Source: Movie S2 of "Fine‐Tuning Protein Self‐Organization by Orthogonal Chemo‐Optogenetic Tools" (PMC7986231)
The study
The authors reconstitute the bacterial cell-division protein FtsZ, a tubulin homologue, on flat model membranes without cells. They replace single tyrosines with a light-removable "caged" tyrosine (ONBY) and ask how this affects GTPase activity and self-organization, with and without UV uncaging.

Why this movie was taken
It shows the protein caged at tyrosine 222, FtsZ(Y222ONBY)-YFP-mts, probably without UV. Purified protein (0.5 µM) is on a supported lipid bilayer with 4 mM GTP and 1 mM Mg2+. YFP (shown yellow) reports FtsZ; the mts is an amphipathic helix that attaches it to the membrane. TIRF microscopy detects protein at or near the membrane, so brightness reflects local protein amount. Single panel; printed clock 0.00 to 14.95 min, 300 frames, about 3 s apart. Scale bar 5 µm.

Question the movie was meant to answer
Does the caged protein assemble on the membrane, and if so, what patterns appear and how do they change with time?

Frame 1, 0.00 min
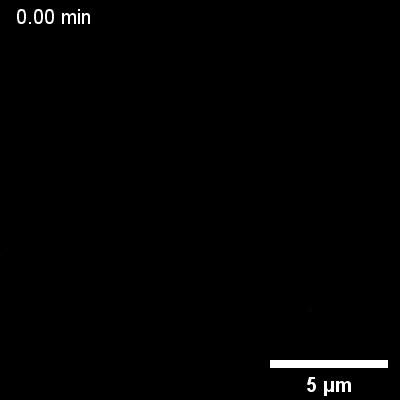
FtsZ is the tubulin-like GTPase that builds the bacterial division ring, and here it is stripped down to purified protein, a flat lipid bilayer, GTP and Mg2+. In earlier work, GTP-bound FtsZ subunits stack head to tail into protofilaments. The active site forms where two subunits meet, so assembly itself triggers GTP hydrolysis, which weakens the contacts and lets subunits leave. Filaments that gain subunits at one end and lose them at the other treadmill, and FtsZ-YFP-mts on bilayers can organise into rotating rings this way. The mts helix stands in for the cell's own anchors, FtsA and ZipA. A single helix probably binds lipid weakly, so a filament carrying many of them should hold on far better than a monomer.

The experiment asks whether a bulky ONBY cage on tyrosine 222 blocks polymerisation, slows GTP turnover, or leaves both able to support patterns.

At the start, the membrane carries no detectable FtsZ assemblies: YFP signal is essentially absent across the bilayer, with no filaments, rings or patches. Assembly has probably not yet begun, or GTP has only just been added. Sparse monomers or short oligomers could still be present below the display threshold, so this darkness does not yet show that the cage blocks assembly.

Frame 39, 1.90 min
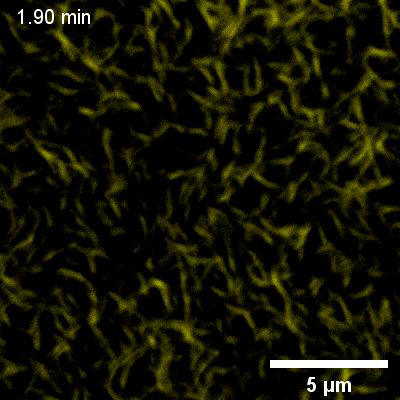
The caged FtsZ polymerises on the membrane, so ONBY at tyrosine 222 does not abolish subunit contacts, assuming the cage is intact. Sparse, faint specks are already detectable by 0.3 min, become short strands across the bilayer by about 0.65 min, and by 1.9 min form a crowded field of mostly separate strands with roughly two thirds of the membrane still dark. Strand number, length and brightness all rise, which fits continued nucleation or recruitment from solution together with growth. Many-anchored filaments probably stay bound longer and capture more protein.

The strands are often a micrometre or more long and uneven in brightness, so they are probably overlapping or laterally associated protofilaments, which TIRF cannot resolve singly. From about 1.25 min many bend into arcs, and above and right of centre one arc closes by about 1.6 min into a small loop about 1 µm wide that is still there at 1.9 min. Filaments can therefore curve tightly enough to close before the membrane is crowded. Some strands meet in branched or star-like junctions. A few bundles persist in place while much of the surrounding field rearranges, so filaments are turning over or moving. Treadmilling is possible, but no sustained rotating ring is evident, and GTPase activity cannot be read from this.

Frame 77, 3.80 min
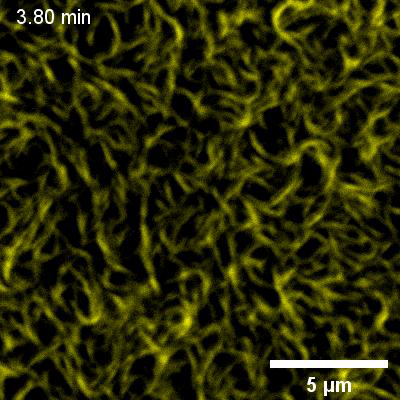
FtsZ keeps accumulating on the membrane and its filaments are crowding into a continuous network. YFP signal climbs steadily from 1.9 to 3.8 min without a clear plateau, and the separate short strands become longer, curved bundles that run alongside and across one another. Net recruitment therefore still exceeds loss. Crowding probably promotes lateral association, though TIRF cannot tell true bonding from overlap.

Curvature is now more persistent. A hook about 1.5 µm across, evident by 2.55 min, stays in roughly the same place while its outline changes, and a second arch right of centre brightens from about 3.15 min. Neighbouring strands rearrange within 20 s or so, so some bundles probably outlast the filaments feeding them. Intrinsic filament bend, perhaps reinforced by treadmilling, could produce these arcs. In earlier work, FtsZ-YFP-mts formed rotating rings when surface density was suitable; here the loops are mostly open, and circulation around them cannot be established.

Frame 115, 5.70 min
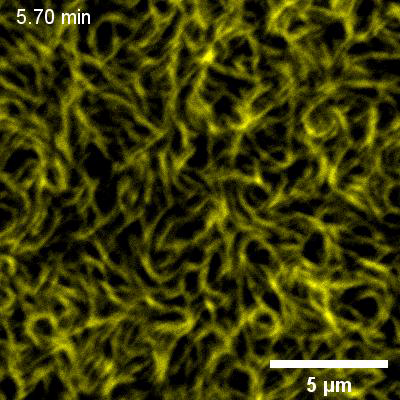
FtsZ increasingly organises into closed loops and small swirls within a mesh that is still gaining protein. YFP signal rises about 40% over the interval, at a fairly even pace, so recruitment still outpaces loss.

A ring about 1.2 µm across at lower right is recognisable from 4.10 min and holds its place until 5.70 min, while the strands around it change. Similar rings appear at lower left, and by 5.40 min a swirl about 1.7 µm wide has formed at upper right. Bent filaments probably close on themselves or follow existing curved bundles, and crowding helps. Chiral treadmilling could also do this, but bright segments on these loops mostly stay put or shift without a shared direction. In the paper's wild-type movie, taken at the same frame interval, most moving segments run clockwise at roughly 30 nm/s, so such rotation should have been visible here. These loops are probably curved bundles that exchange or shift material without steady circulation.

Individual bundles do turn over: a long straight strand left of centre is gone by 4.75 min, and the right-of-centre arch noted earlier dissolves. A star-like junction above centre persists throughout, perhaps as a crossing continually resupplied with filaments. The caged protein therefore supports dynamic remodelling, though this gives no GTPase rate.

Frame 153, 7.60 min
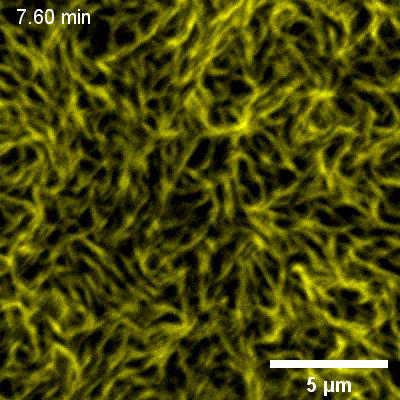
FtsZ is now filling the remaining bare membrane more than reinforcing its existing bundles. By 7.60 min strands cover the bilayer more evenly and the large gaps have shrunk, while the strongest bundles look little brighter. Net recruitment continues, with YFP signal up about 20%, but roughly a third more slowly than in the previous interval. The haze at 6.00 min is a brief loss of focus, not depolymerisation.

The closed loops prove temporary. The small lower-right ring is still recognisable at 6.65 min but breaks up over the next 40 s or so, the lower-left ring is lost too, and the upper-right swirl loosens into a poorly defined loop. The larger loop at lower right lasts longer, its rim reshaping as strands invade its interior. Meanwhile, roughly parallel strands align left of and below centre, probably because crowded filaments steer one another.

A cup-shaped arc above centre, joined to a branched junction, persists from about 6.65 min, so some curved bundles outlast their neighbours. The caged polymer is still remodelling, but its loops change by breaking, filling and bending, with no consistent rotation.

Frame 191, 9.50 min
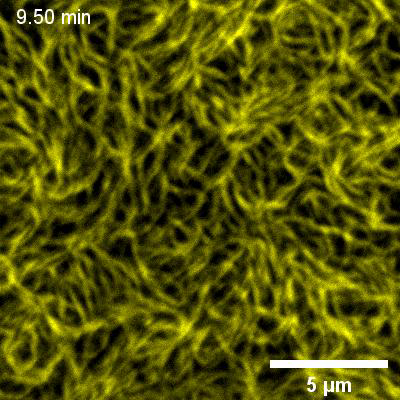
FtsZ is spreading into a more uniform, close-packed mesh rather than building thicker bundles. Strands occupy more of the remaining gaps by 9.50 min, while the brightest bundles lose their prominence. YFP signal rises nearly another 20%, at about the same pace as in the previous interval, so net recruitment continues while polymer is redistributed by turnover or movement; the softer strands near 8.55 min are mainly a focus change.

Even the long-lived structures remodel. The cup-shaped arc above centre survives to about 8.85 min, then gives way to a fan of nearly parallel strands by 9.50 min, and the bright hook at lower right dissolves sooner. Meanwhile a loop about 1.5 µm wide becomes clear at lower left by 8.85 min and persists, and strands curve into a broader swirl left of centre by 9.50 min. A star-like junction below centre stays in place throughout, perhaps because its filaments are replaced.

Filament curvature and crowding could together favour these swirls. The caged protein still reorganises after nine minutes, but more slowly than at first: about half the pattern now survives a minute, against about a quarter in the first three minutes. Its swirls show no consistent circulation.

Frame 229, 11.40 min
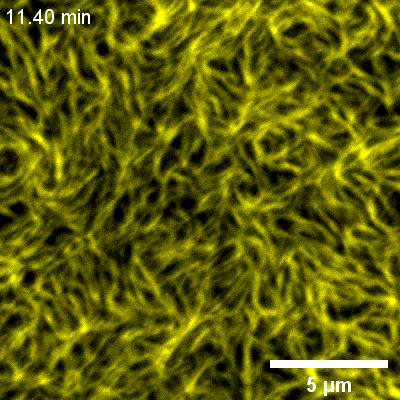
FtsZ keeps packing the membrane while the overall mesh stays much the same: by 11.40 min strands fill more of the remaining gaps, without a general thickening of bundles. YFP signal rises about another 13% at a nearly unchanged pace, so net recruitment has not stopped, and filaments also exchange or shift within an already crowded layer.

Loops form and vanish at different sites. The ring right of centre at 9.50 min loses its outline by about 10.45 min, while just beside it strands curve around a small gap and make a loop a little over 1 µm wide that lasts to 11.40 min. The lower-left loop breaks up by about 10.75 min, yet the curved strands at the left edge tighten into a swirl around a dark core. Crowded, bent filaments probably nest along one another to make these vortex-like patterns.

The star-like junction below centre draws out into a diagonal bundle, so even this long-lived site is remodelled. Caged FtsZ remains dynamic, with no sign of net disassembly from GTP depletion. The vortex-like patterns are shapes rather than rotating rings, as far as motion along them can be followed at 3 s intervals.

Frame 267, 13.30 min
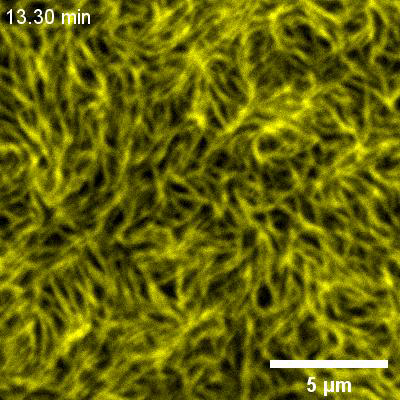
FtsZ still accumulates, but its network is becoming harder to rearrange. YFP signal rises about another 9%, the smallest gain so far, and about 60% of the pattern now survives a minute. In earlier work with wild-type FtsZ-YFP-mts, a very dense layer behaved as aligned, nematic-like filaments that changed little over 10 min (PMC5979038), so crowding probably slows remodelling here too. The mesh also looks more even by 13.30 min and bright bundles near the top and left edge fade, although slightly softer focus from about 12.2 min adds to that impression.

Lifetimes vary from site to site. A ring right of centre, about 1.3 µm wide, weakens near 12.05 min, then sharpens around a dark core and lasts to 13.30 min. Just below it, strands outline a second loop by 12.35 min, but its rim breaks and strands cross it between 13.00 and 13.30 min. The left-edge swirl's core fills in. The right-hand junction stays put while the strands radiating from it change, which fits continual resupply.

GTP is about 8,000-fold above FtsZ, so exhausting it by now would take roughly 600 GTP per subunit every minute, far more than FtsZ is likely to turn over. Continued assembly therefore cannot show whether the cage slows hydrolysis. Neither ring shows steady rotation.

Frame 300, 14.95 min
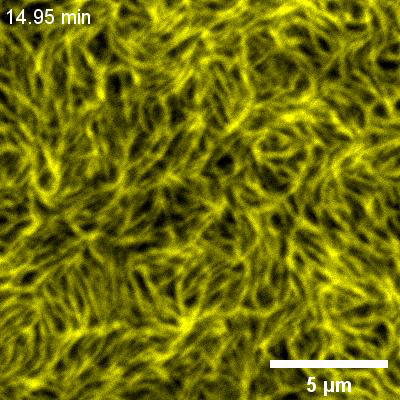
Caged FtsZ ends the movie still gaining protein in a crowded, slowly remodelling network. YFP signal rises about another 10%, in gaps and bundles alike, so gain still exceeds loss and no plateau is reached. Yet about two thirds of the pattern now survives a minute, against about a quarter in the first three minutes.

A U-shaped bundle at the left tightens into a closed loop about 1 µm wide around a dark core by 14.70 min. The ring right of centre holds its site, but strands enter its core and broader arcs wrap around it below, making a nested swirl. The loop just below it closes again near 13.6 min, then strands cross it. Below centre, the diagonal bundle gathers into a star-like junction again from about 14.10 min, so such sites can re-form as well as persist. At lower right, a bare gap gradually fills and neighbouring strands become more parallel, probably because crowded filaments steer one another.

The Y222-caged protein thus assembles and remodels for 15 minutes, with mostly temporary loops and swirls but no consistent rotation. The paper's wild-type movie at the same protein, GTP and Mg2+ concentrations shows clockwise rings and loses three quarters or more of its pattern each minute. The cage therefore probably slows or disorganises treadmilling, although the denser caged layer could itself hinder rotation. GTPase assays at matched surface density would separate the two.

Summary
FtsZ subunits bind GTP, join head to tail into protofilaments and, through the mts helix, hold onto the bilayer. In earlier work, assembly triggers hydrolysis, so filaments keep losing and regaining subunits. Here the membrane is bare at 0.00 min. Specks appear by 0.3 min, short strands by 0.65 min, a crowded field of separate strands by 1.9 min and a dense network by 3.80 min. YFP signal climbs fastest to about 5.7 min, then at roughly half to two thirds of that pace to the end, still rising about 10% in the last interval. From about 7.6 min polymer mainly fills gaps. The mesh never freezes, but it slows: about a quarter of the pattern survives a minute early on, about two thirds at the end. Loops roughly 1 to 1.7 µm wide form, reshape and dissolve over tens of seconds to minutes, the first by about 1.6 min, and late strands nest into swirls or lie in parallel. Intrinsic filament bend, crowding and turnover together probably produce these patterns. No net disassembly occurs, as expected with GTP in large excess.

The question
Yes, the caged protein assembles. Bare membrane at 0.00 min against a dense network at 3.80 min settles that. This movie carries no UV mark, unlike the paper's UV movie, though frames cannot show that every cage was intact. The patterns are a curved, bundled mesh with mostly temporary loops and swirls (5.70 to 14.95 min), which becomes denser, more even and slower to rearrange. No consistent rotation is found: at loop-like sites where motion could be followed, it goes either way and is mostly slow. The wild-type movie, with the same protein, GTP and Mg2+ concentrations and frame interval, shows mainly clockwise motion near 30 nm/s and faster loss of pattern. The cage thus leaves assembly intact but probably impairs coordinated treadmilling. What remains open is whether it acts through slower GTP hydrolysis, altered filament shape or simply a denser layer. Other Y222 modifications give a precedent: halogenated tyrosines lowered GTPase activity, and two of them gave meshes without rings (PMC9385671).

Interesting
The network slows as it fills. Pattern survival over a minute rises as YFP signal rises, which could mean that crowding traps filaments. In earlier work, dense wild-type layers also changed little (PMC5979038). The slowing is fairly sure, the cause a guess, and overlap of strands may exaggerate it. Photobleaching recovery at several protein densities, for caged and wild-type FtsZ, would test it.

Junctions recur at the same places. The star-like focus below centre stays among the brightest sites at every time sampled from 3.80 to 14.95 min, although its strands change and it becomes a diagonal bundle at 11.40 min; the one above centre fades but keeps its site. Membrane defects or stable filament seeds could pin them. Recurrence is fairly sure, the cause a guess. Imaging labelled lipid and repeating assembly on the same patch after washout would test it.

Strands align locally but not increasingly. Near-parallel arrays appear (7.60 and 14.95 min), yet average local alignment barely changes from 1.9 min to the end while density rises severalfold, and it stays above wild type. Straighter or stiffer bundles could explain this better than crowding alone. Confidence is low, because bundle width and focus affect the measure. Single-filament curvature by electron microscopy or AFM, caged against wild type, would test it.

